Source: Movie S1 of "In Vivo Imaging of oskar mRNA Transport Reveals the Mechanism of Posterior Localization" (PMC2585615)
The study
The authors image oskar mRNA particles in living Drosophila oocytes, labelling them with GFP-tagged Staufen (an RNA-binding protein that colocalizes with oskar mRNA) or with MS2-GFP bound to the mRNA itself. They compare normal oocytes with mutants and drug-treated ones to test competing ideas of how the mRNA is distributed in the cell.

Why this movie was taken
It is the basic wild-type recording with GFP-Staufen. Egg chambers were dissected into oil and filmed in a single focal plane on a wide-field deconvolution microscope. Small bright particles are GFP-Staufen; large grey round structures are yolk vesicles, also visible by wide-field imaging. The posterior pole is to the right. The parts play one after another: the whole field, then a closeup of a region marked by a black rectangle, then the closeup repeated with coloured lines added by the authors to trace some particles. The sequence has 60 time points, 0.478 s apart (about 28 s), played at 20 frames/s. Scale bars 10 µm. The stage is probably 9, but the caption does not say.

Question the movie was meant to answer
How do individual GFP-Staufen particles behave in the oocyte cytoplasm, and where are they found?

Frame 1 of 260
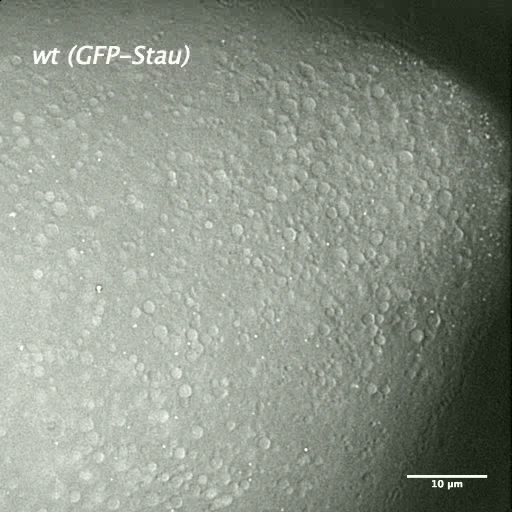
The oocyte is partway through gathering the RNA that will specify its posterior end. From other work, nurse cells supply oskar mRNA, Staufen binds it, and the resulting ribonucleoprotein particles reach the posterior pole by a route that needs microtubules and the plus-end motor kinesin-1. There Oskar protein is made and nucleates the pole plasm, which directs germ cell and abdomen formation. How the particles get there is the disputed point: along a strongly polarized microtubule array, by a random search ending in capture at the cortex, or by cytoplasmic flow. Each predicts different particle movements, which this recording can follow at about half-second intervals.

At this moment GFP-Staufen occupies two places. Many particles crowd along the posterior cortex, so localization is already well under way. Others lie singly and far apart through the cytoplasm between the yolk vesicles, tens of micrometres from the pole, so a pool remains that is probably still in transit. They vary in brightness, perhaps because they carry different numbers of Staufen and RNA molecules, although depth in the focal plane would also alter this. The abundant yolk vesicles fit a vitellogenic oocyte, probably stage 9, and offer a separate reference for bulk flow. A single frame cannot show which particles are moving.

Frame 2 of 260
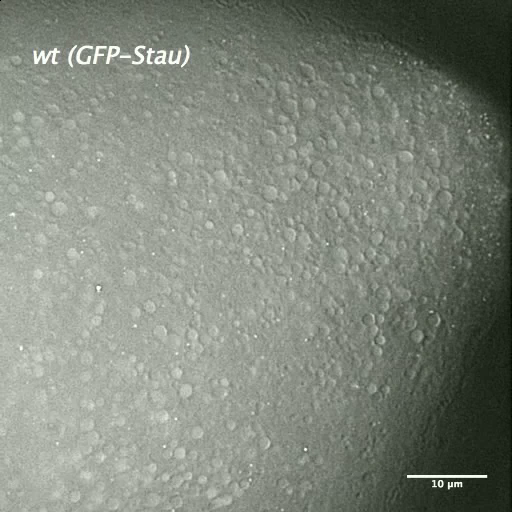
Most of the system holds still over this interval, about half a second if each frame is one time point. The isolated GFP-Staufen particles in the cytoplasm, including several near the lateral cortex, keep nearly the same positions relative to each other and to the yolk vesicles, which are also almost unmoved. The posterior-cortex particles persist as a band.

This argues against fast bulk streaming in this plane at this moment, but it does not test the transport models. In other work, oskar particles move at a few tenths of a micrometre per second, so even a motor-driven run would cover only about 0.2 µm here, barely more than a particle's apparent jitter. A few particles dim or fade without a clear displacement, which may reflect small movements out of the focal plane or noise rather than loss of Staufen. Directed runs, if present, need more frames to show.

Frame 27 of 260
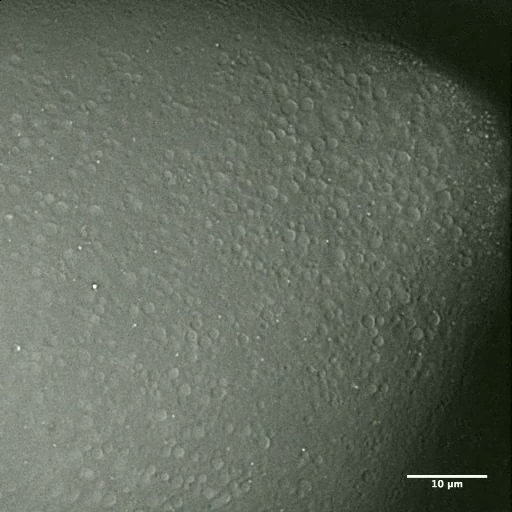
Over roughly 12 seconds, most of the GFP-Staufen particles that can be followed make no long-range progress, but a few make directed runs. The brightest one in the anterior part of the field moves only about half a micrometre, away from the posterior, and several others shift by a few tenths of a micrometre in differing directions. These stalled particles may be tethered, or confined by the crowded cytoplasm.

The mobile minority looks different. One anterior particle comes into view, covers about 2 µm nearly straight away from the posterior in about 3 seconds, near 0.7 µm/s, and is lost. A fainter particle in the posterior cytoplasm also travels a few micrometres away from the pole. Yolk vesicles shift by no more than about 0.2 µm, so flow cannot carry either particle, and motor transport is likely. Others appear or vanish with no visible path, perhaps mobile particles crossing the thin focal plane. The posterior accumulation persists without a visible gain, and overall dimming, probably bleaching, makes losses of faint particles unreliable.

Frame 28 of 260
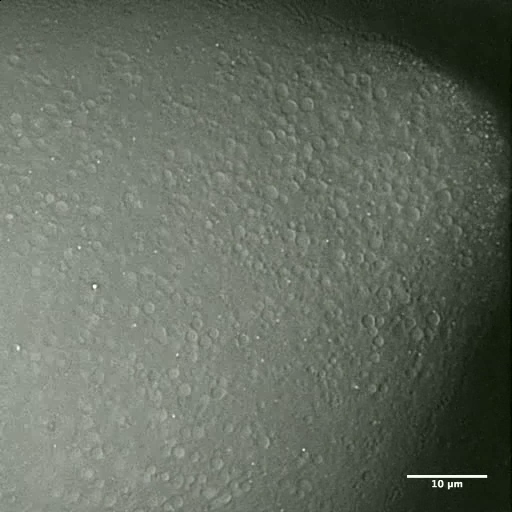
The GFP-Staufen particles in the anterior cytoplasm are effectively at rest over this half-second step. About eight that can be matched, including the brightest, stay within roughly 0.1 µm of their positions, and the neighbouring yolk vesicles hold still with them. A run at a few tenths of a micrometre per second would have shifted a particle by about 0.2 µm, so none of these is clearly moving at that speed now. They could be tethered, caged by the crowded cytoplasm, or pausing between runs; one step cannot separate these.

A few faint particles appear or fade, but image compression changes the background texture abruptly here, so I do not read this as particles arriving or leaving. It also weakens my earlier suggestion that such changes reveal a mobile fraction. The posterior band shows no measurable gain, as expected if few particles reach it in any half second.

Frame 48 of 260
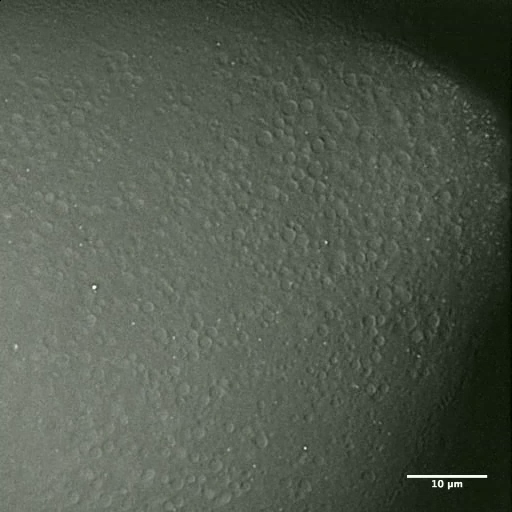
Most cytoplasmic GFP-Staufen particles stay confined for about another 10 seconds, so the pauses seen earlier can outlast a single step by a wide margin. The brightest particle and several others, including a close pair near the lateral cortex, end within about 0.2 µm of where they began. Neighbouring yolk vesicles hold their arrangement too, so a shared flow of more than a few hundredths of a micrometre per second is unlikely here.

One particle in the posterior cytoplasm is a clear exception. It moves steadily for about 7 seconds, obliquely away from the pole, covering about 2 µm at close to 0.3 µm/s, and then stops. Nearby particles and yolk vesicles do not share the movement, so a motor-driven run is likely, and it leads away from the target. Another particle brightens with little lateral displacement, probably by moving into focus. The posterior band persists without visible gain. Most particles are therefore stalled, whether tethered or caged, and mobile ones are a minority at any moment.

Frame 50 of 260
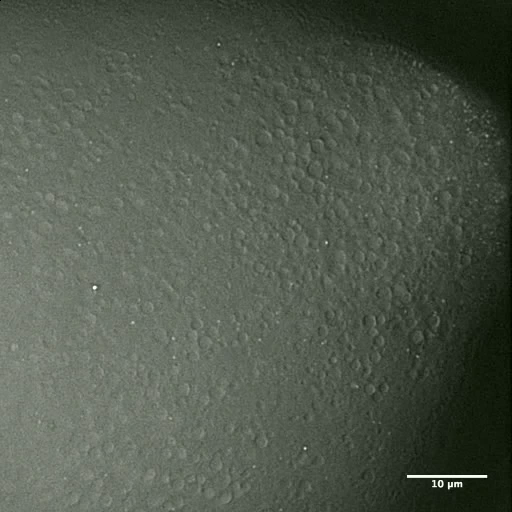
One GFP-Staufen particle in the anterior cytoplasm has probably moved in depth while its neighbours stay stalled. Over about one second it loses most of its brightness, mainly in the first half-second step, and becomes a faint, broader spot within about 0.4 µm of its old position. It had risen from near background only a few seconds earlier, which suits a particle passing through focus. The brightest particle and several others nearby keep both brightness and position, so bleaching or a shift of the whole focal plane would not explain it. A few tenths of a micrometre of vertical movement would be enough, but this plane cannot show whether a motor or local jostling drove it. Loss of Staufen, or a loose cluster coming apart, is possible but less likely.

This qualifies my earlier count of stalled particles: stillness in the plane does not exclude movement along the viewing axis. Yolk vesicles stay nearly in place, so there is no sign of fast flow, and the posterior band shows no measurable gain.

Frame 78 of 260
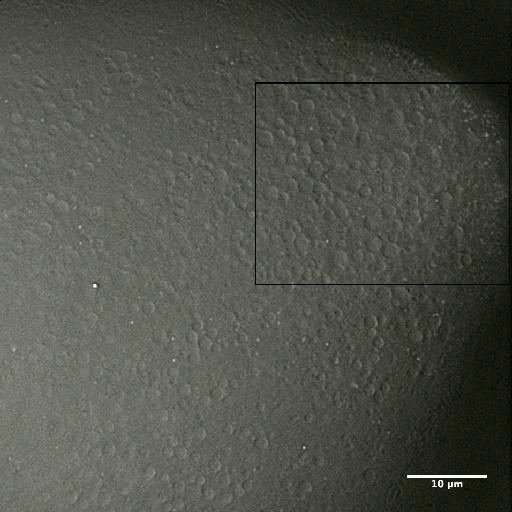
A few GFP-Staufen particles finish the recording on the move while most stay stalled. The 60 time points run out at frame 60 and the final image is then held, so only the first 5 seconds or so here report on the living cell. In that time most matched cytoplasmic particles, including the brightest, stay within about 0.3 µm of where they were.

In the posterior cytoplasm, one bright particle travels about 1.5 µm obliquely away from the pole, near 0.3 µm/s, and slows at the end. Another, a few micrometres away, moves about 1.4 µm obliquely toward the posterior. The nearby yolk vesicles shift by no more than about 0.2 µm, and flow could not carry neighbours in opposite directions, so motor-driven runs are likely. A third particle, toward the lateral cortex, shifts about half a micrometre toward the posterior, which could be a brief step or jostling.

The posterior band persists with no measurable gain, so over about 28 seconds delivery is too sparse to register there. The authors' boxed region includes this band and the adjoining cytoplasm.

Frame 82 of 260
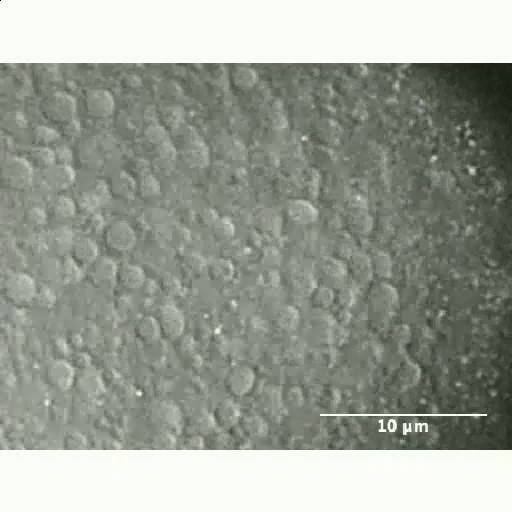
The GFP-Staufen pool near the posterior is made of separate particles, not a continuous cap. The closeup apparently restarts the same recording, so differences from the last view are not new events. At this magnification, a tight group of about six bright particles lies within a couple of micrometres of the cell edge. Fainter spots, some perhaps not Staufen, extend several micrometres inward through cytoplasm with few large yolk vesicles. My earlier "band along the cortex" was therefore too narrow: some of these particles may be near the pole but not yet anchored.

Over the one half-second step shown, the bright group and the isolated particles among the yolk vesicles stay within about 0.1 µm, so none shows a clear run. Cortical anchoring, which in other work involves actin and Oskar protein itself, could hold the group, but stillness this brief cannot distinguish it from a pause. Abrupt compression smoothing makes changes in the faintest spots unreliable.

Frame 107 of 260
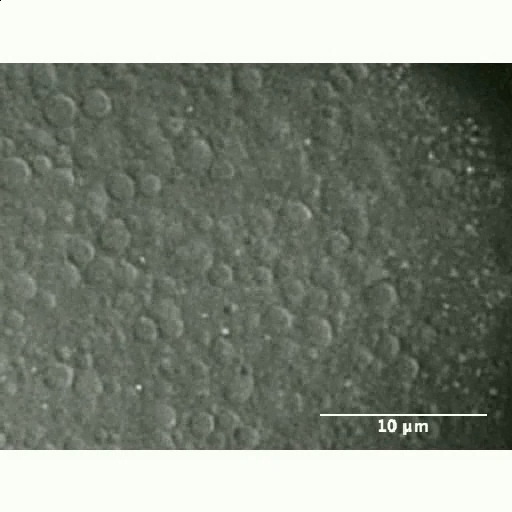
Most cytoplasmic GFP-Staufen particles make only short displacements, but one makes a sustained run away from the pole. Over about 8 of these 12 seconds, a particle near the posterior group comes into view, moves obliquely away from the pole for roughly 3 µm at about 0.4 µm/s, and dims as it goes. Nearby yolk vesicles shift by about 0.2 µm or less, so flow does not carry it and a motor probably does.

Elsewhere movement is local. One bright particle among the yolk vesicles shifts roughly 0.6 µm toward the posterior, almost all in the first half, then stops and slips back slightly. Another bright particle instead creeps some 0.4 µm sideways. Brief interrupted pulls and jostling both remain possible for these. Two fainter particles come into view and stay close to where they appear, one drifting about half a micrometre anteriorly and sideways, so they probably entered focus from another depth.

The posterior group persists despite general dimming, consistent with anchoring there. Since this replays the opening seconds, it adds detail, not independent evidence.

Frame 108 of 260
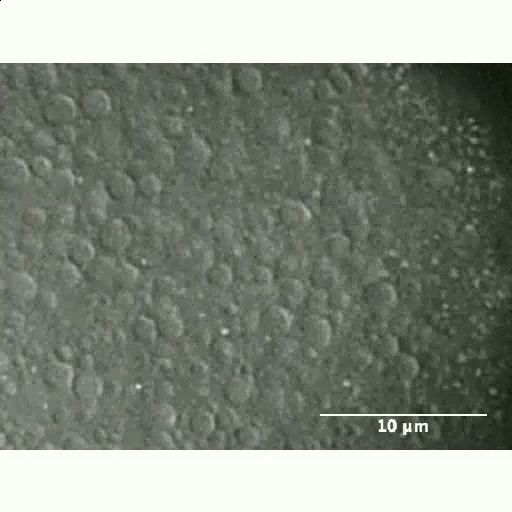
The cytoplasmic GFP-Staufen particles remain mostly stalled over this half-second step. The two brightest among the yolk vesicles stay within about 0.05 µm of their positions, as do several fainter ones. A few shift by 0.1 µm or so, and a dim one perhaps 0.2 µm anteriorly while fading, which is too small and brief to call a run. The yolk vesicles hold still, so local flow is not carrying anything along at this moment.

No particle can be shown to arrive from nowhere. One in the posterior half of the view and a faint one among the anterior yolk vesicles both gain contrast close to where they were already detectable a step earlier. Movement toward the focal plane would explain this, but a jump in compression between these frames may account for part of it and makes fainter changes unreadable. The posterior group keeps its arrangement, as expected of particles that are anchored or paused.

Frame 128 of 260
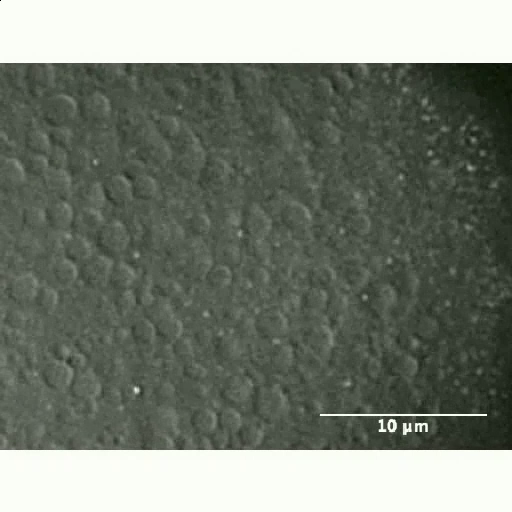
Several GFP-Staufen particles now make directed runs, in different directions, while most of those in view stay local. Over about 9.6 seconds, one in the posterior cytoplasm appears and runs about 2 µm obliquely away from the pole, near 0.3 µm/s, before stopping. Among the anterior yolk vesicles, another advances about 1.4 µm, partly sideways and partly toward the posterior. A third comes into view about 1.5 µm from one of the two brightest particles and shifts roughly 1.2 µm, also sideways and posteriorly. Yolk vesicles move by 0.2 µm or less, so flow does not explain these paths, and motors on variably oriented microtubules are likely.

The bright particle beside that third one loses most of its contrast within about three seconds but remains as a faint spot within roughly 0.4 µm, so it has probably moved in depth. The other brightest particle ends only about 0.25 µm away. A neighbour drifts about 0.6 µm anteriorly and sideways, to which a slight anterior drift of nearby vesicles may contribute. The posterior group persists without measurable gain.

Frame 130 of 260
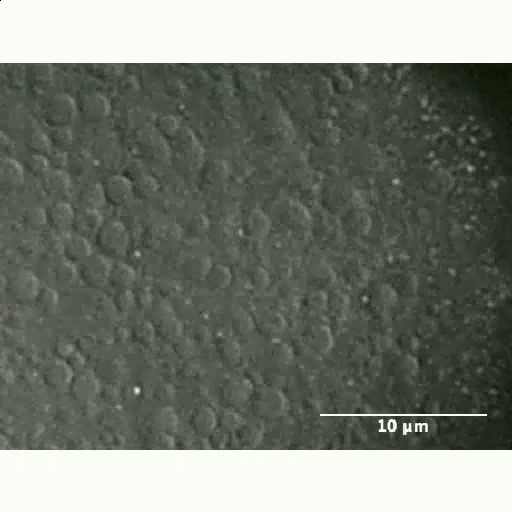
One GFP-Staufen particle, about 4-5 µm anterior to the posterior group, now makes what looks like the start of a run while the rest stay stalled. It shifts about 0.2 µm in each of two successive half-second steps, both obliquely away from the posterior, giving about 0.4 µm/s. That suits a motor-driven oskar particle better than random jostling, though two steps are few. Bright particles in the posterior group and nearby yolk vesicles do not share the movement, so local flow is an unlikely cause. The particle also looks brighter at the end, perhaps from rising into focus, but a compression jump makes that uncertain.

If this is a run, its direction means that not every movement leads to the pole. Kinesin on a microtubule whose plus end points away from the posterior could produce it, as could dynein; this movie cannot separate them. The brightest particle and several others stay within about 0.15 µm.

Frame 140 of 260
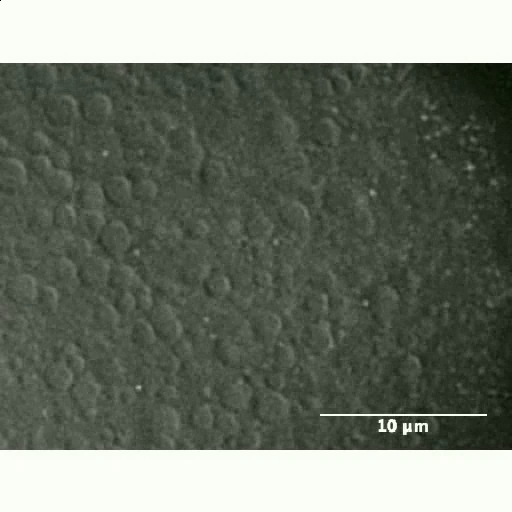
Several GFP-Staufen particles now run in opposing directions. The one that had begun moving anterior to the posterior group continues obliquely away from the pole, covering about 1.6 µm net in roughly 4.8 s. It travels near 0.4 µm/s for most of this time, then slows over the last second or so. A yolk vesicle near its path shifts by less than 0.2 µm, so flow is not carrying it. This supports my earlier suspicion of motor transport, and the slowing may mean that the particle is pausing or leaving its microtubule. The motor remains unidentified.

A few micrometres away, another particle starts slowly and then moves about 1.4 µm in all, obliquely toward the posterior, passing close to a particle that stays put. Among the anterior yolk vesicles, a third moves about 0.7 µm, also partly toward the posterior, with adjacent vesicles drifting at most about 0.2 µm. Neighbours running in opposite directions argue against a strictly one-way transport system, though three are a small sample. The brightest particle and several others stay within about 0.25 µm, so active movement is still the exception.

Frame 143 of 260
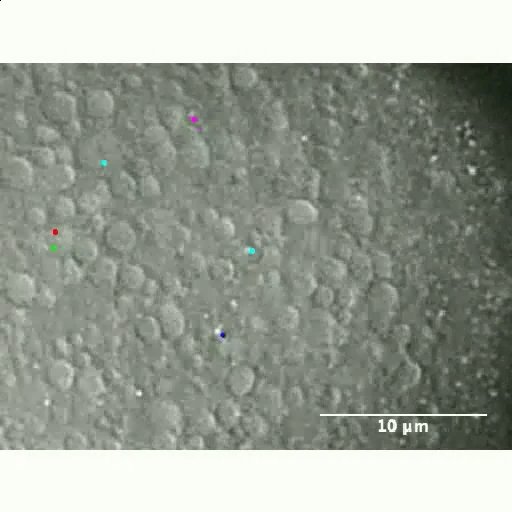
The GFP-Staufen pool is back at its opening state, with the same recording now replayed and the authors' markers added, so nothing after the last note is a new event in the cell. Over the half-second or so shown, neither the marked particles nor the brightest unmarked ones clearly move more than about 0.1 µm, and the yolk vesicles and the posterior group hold their places.

The six initial markers all lie in cytoplasm among yolk vesicles, roughly 14-25 µm from the posterior group. Any runs they trace would therefore concern particles well before they reach the cortex. The authors chose which particles to mark, by a rule the movie does not state, and others nearby are left unmarked, so the selection cannot tell us what fraction is mobile. The markers may also follow fainter particles than I could, and my earlier impression of few mobile particles may prove too low. The comparison to watch is whether neighbouring tracks share a direction, as flow would predict, or diverge.

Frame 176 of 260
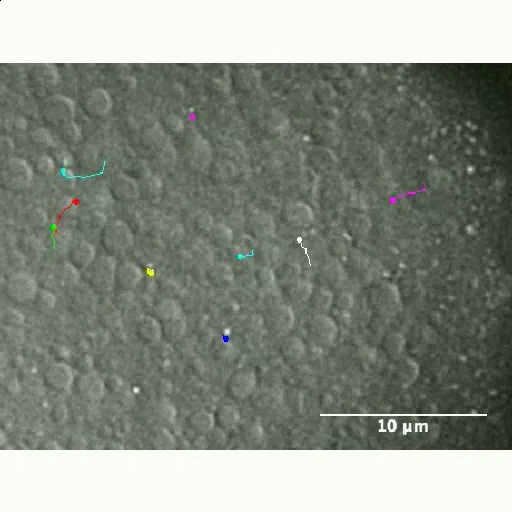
Some GFP-Staufen particles make micrometre-scale runs in different directions while others remain confined, as a weakly biased microtubule network would predict; in other work about 60% of oocyte microtubules grow toward the posterior (PMC5643094). Each time point is now shown for two frames, so this stretch covers about 7.6 seconds. One anterior particle moves sideways, turns, and runs anteriorly: about 2 µm in the first 2 seconds or so, near 1 µm/s, then slows and stops. Two particles a few micrometres away move otherwise: one travels about 2 µm, more sideways than posteriorly and near 0.3 µm/s, and the other about 1 µm sideways before stalling.

Nearer the pole, a later-marked particle moves about 2 µm away from it, near 0.5 µm/s, while another moves mainly sideways. Neighbouring yolk vesicles mostly hold within about 0.2 µm, so bulk flow does not explain these paths. Motors are likely, though these tracks do not identify which.

The tracks reveal runs I missed, so I underestimated the mobile fraction. Not every marked particle is mobile, however: three stay within about 0.3 µm.

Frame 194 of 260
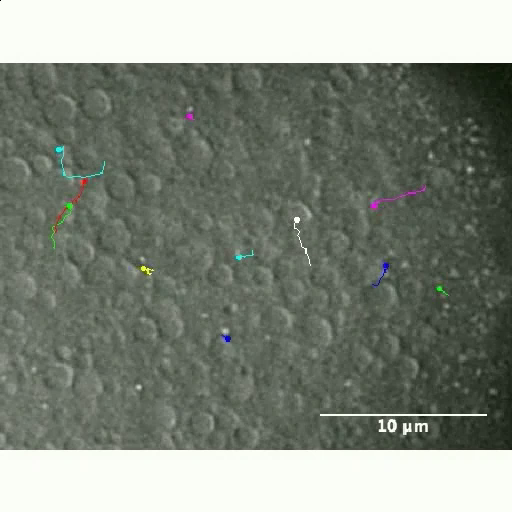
The GFP-Staufen particles alternate between runs and pauses. The anterior particle that had stopped now turns sharply and travels about 1.5 µm sideways within about 2 seconds, near 0.8 µm/s, before pausing again. Its earlier stop was therefore not permanent capture.

Two neighbours each advance about 1.3-1.5 µm, mainly sideways with some posterior movement, during the same 4 seconds. The one behind nearly retraces, about 6 seconds later and within about 0.3 µm, the path the other had taken, so they may be using the same microtubule or bundle. All three shift toward the same lateral side, and the vesicles right beside them are hard to match, so a small local drift could contribute. Vesicles a few micrometres away hold their places.

Nearer the pole, directions still diverge. The long track away from it reaches about 3 µm and slows, a newly marked particle moves mainly sideways with a slight posterior component, and another leaves the pole with a first step of more than half a micrometre, over 1 µm/s. Confined particles still persist among them, so proximity to the pole does not enforce posterior movement.

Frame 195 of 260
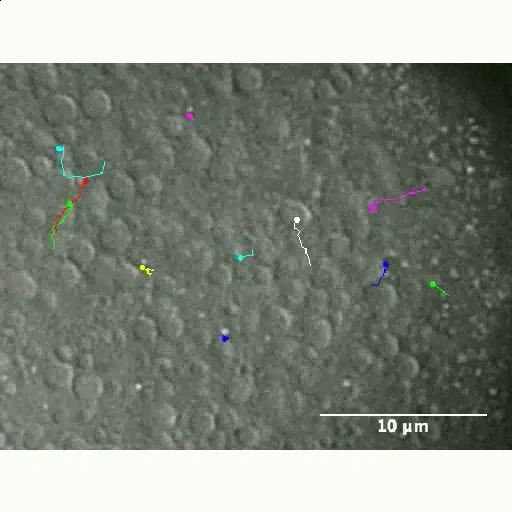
One GFP-Staufen particle near the posterior group continues the fast run it has just begun while the rest stay nearly still. Its marker advances about 0.5 µm in this half-second step, obliquely away from the pole along its previous heading, for a net path of about 1.1 µm. That is close to 1 µm/s and a little slower than its previous step. Two successive steps in one direction favour a motor on a microtubule over random jostling, but error in placing the marker could inflate the speed.

The other marked particles shift by less than about 0.2 µm, including the long-track particle that had slowed a few micrometres away. The unmarked bright particle in the anterior cytoplasm and its neighbouring yolk vesicles hold their places. Fast transport is therefore a property of individual particles at particular moments, and here it leads away from the pole.

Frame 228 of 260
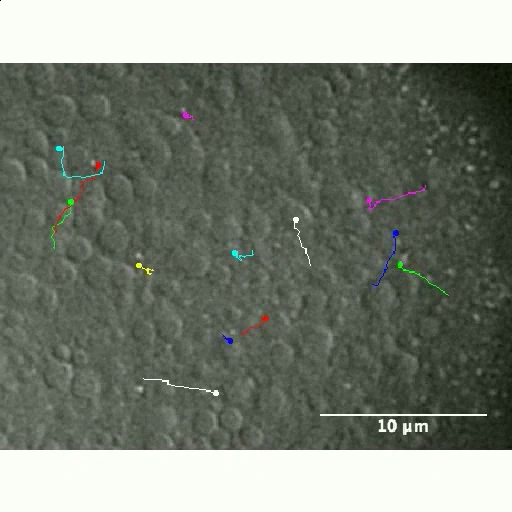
A GFP-Staufen particle in the anterior cytoplasm is traced making the longest posterior-directed run so far, about 4.5 µm in roughly 7 seconds with only a brief sidestep and pause, near 0.65 µm/s when moving. A bright neighbour less than 1 µm from its path and nearby yolk vesicles hold their places. Flow cannot explain that contrast, so a motor on a microtubule, possibly kinesin-1, is likely. The particle itself is too faint to make out in this copy, so the run rests on the authors' trace. A second newly tracked particle advances about 1.6 µm obliquely toward the pole, then slows, beside one that barely shifts.

Nearer the pole, one particle, which is visible as well as traced, goes about 2 µm farther away at about 0.3 µm/s before slowing; another runs about 2 µm sideways, mostly within 3 seconds, and stops. Opposed runs in one cytoplasm fit mixed microtubule orientations, perhaps with a slight posterior bias, which these selected tracks cannot measure. Several other markers stay fixed, but those particles may have paused or left focus.

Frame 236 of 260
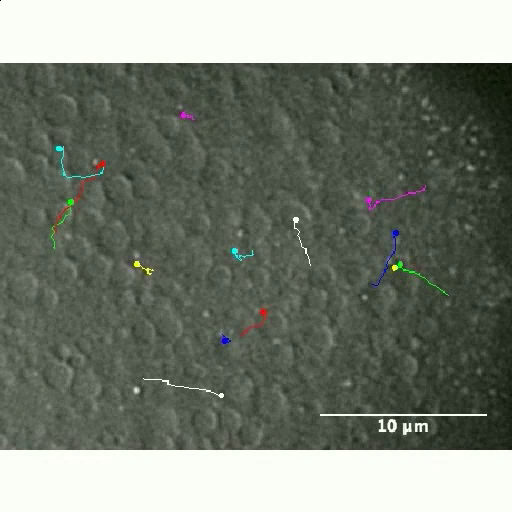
The longest posterior-directed run now ends. Over about 2 seconds the GFP-Staufen particle that made it advances only about 0.35 µm more, mostly at the start, then nearly stops, still far from the posterior group. Its bright neighbour shifts less than 0.2 µm and nearby yolk vesicles hold their places, so this is the particle's own pause, perhaps from motor detachment or an obstacle. A single run therefore covers only part of the journey to the pole.

The other particle heading obliquely toward the pole has turned sideways, gaining about 0.4 µm before slowing, while the confined one beside it slips about 0.3 µm anteriorly. Such small, unmatched movements suit switching between filaments or local jostling better than flow.

A new marker appears about half a micrometre from where a track leading away from the pole had stopped, and barely moves. It follows another particle, because at these time points two separate spots can be seen side by side. Several unmarked particles also become clearer, probably from focus, though compression contributes.

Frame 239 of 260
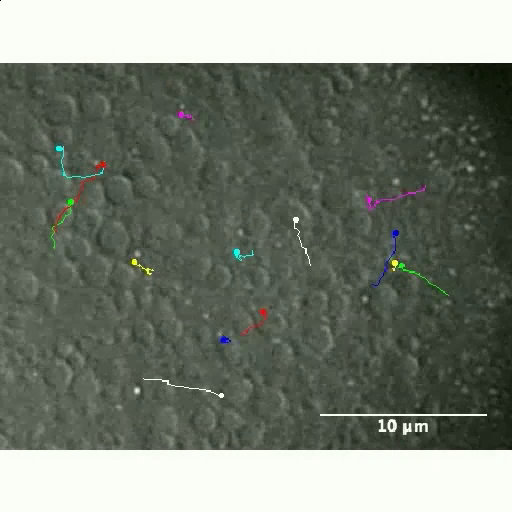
The GFP-Staufen particles mostly pause here, over about 1 second. The particle that made the long posterior-directed run is marked where it stopped, and its bright neighbour and the yolk vesicles around them also hold still. The stop is therefore more than a single-step hesitation, though still too brief to tell motor detachment from an obstacle.

The remaining movements are small. The newly marked particle nearer the pole shifts about 0.25 µm sideways, mostly in the last step. Two anterior particles slip about 0.1-0.2 µm anteriorly, while another in mid-cytoplasm edges 0.15 µm posteriorly. Such short, unmatched steps suit local jostling within a crowded cytoplasm, or brief motor tugs, better than flow.

The earlier track beside the newly marked particle shifts by no more than about 0.1 µm, so the two neighbours remain separate. An unmarked particle becomes clear nearby only as compression changes, so I cannot call it an arrival.

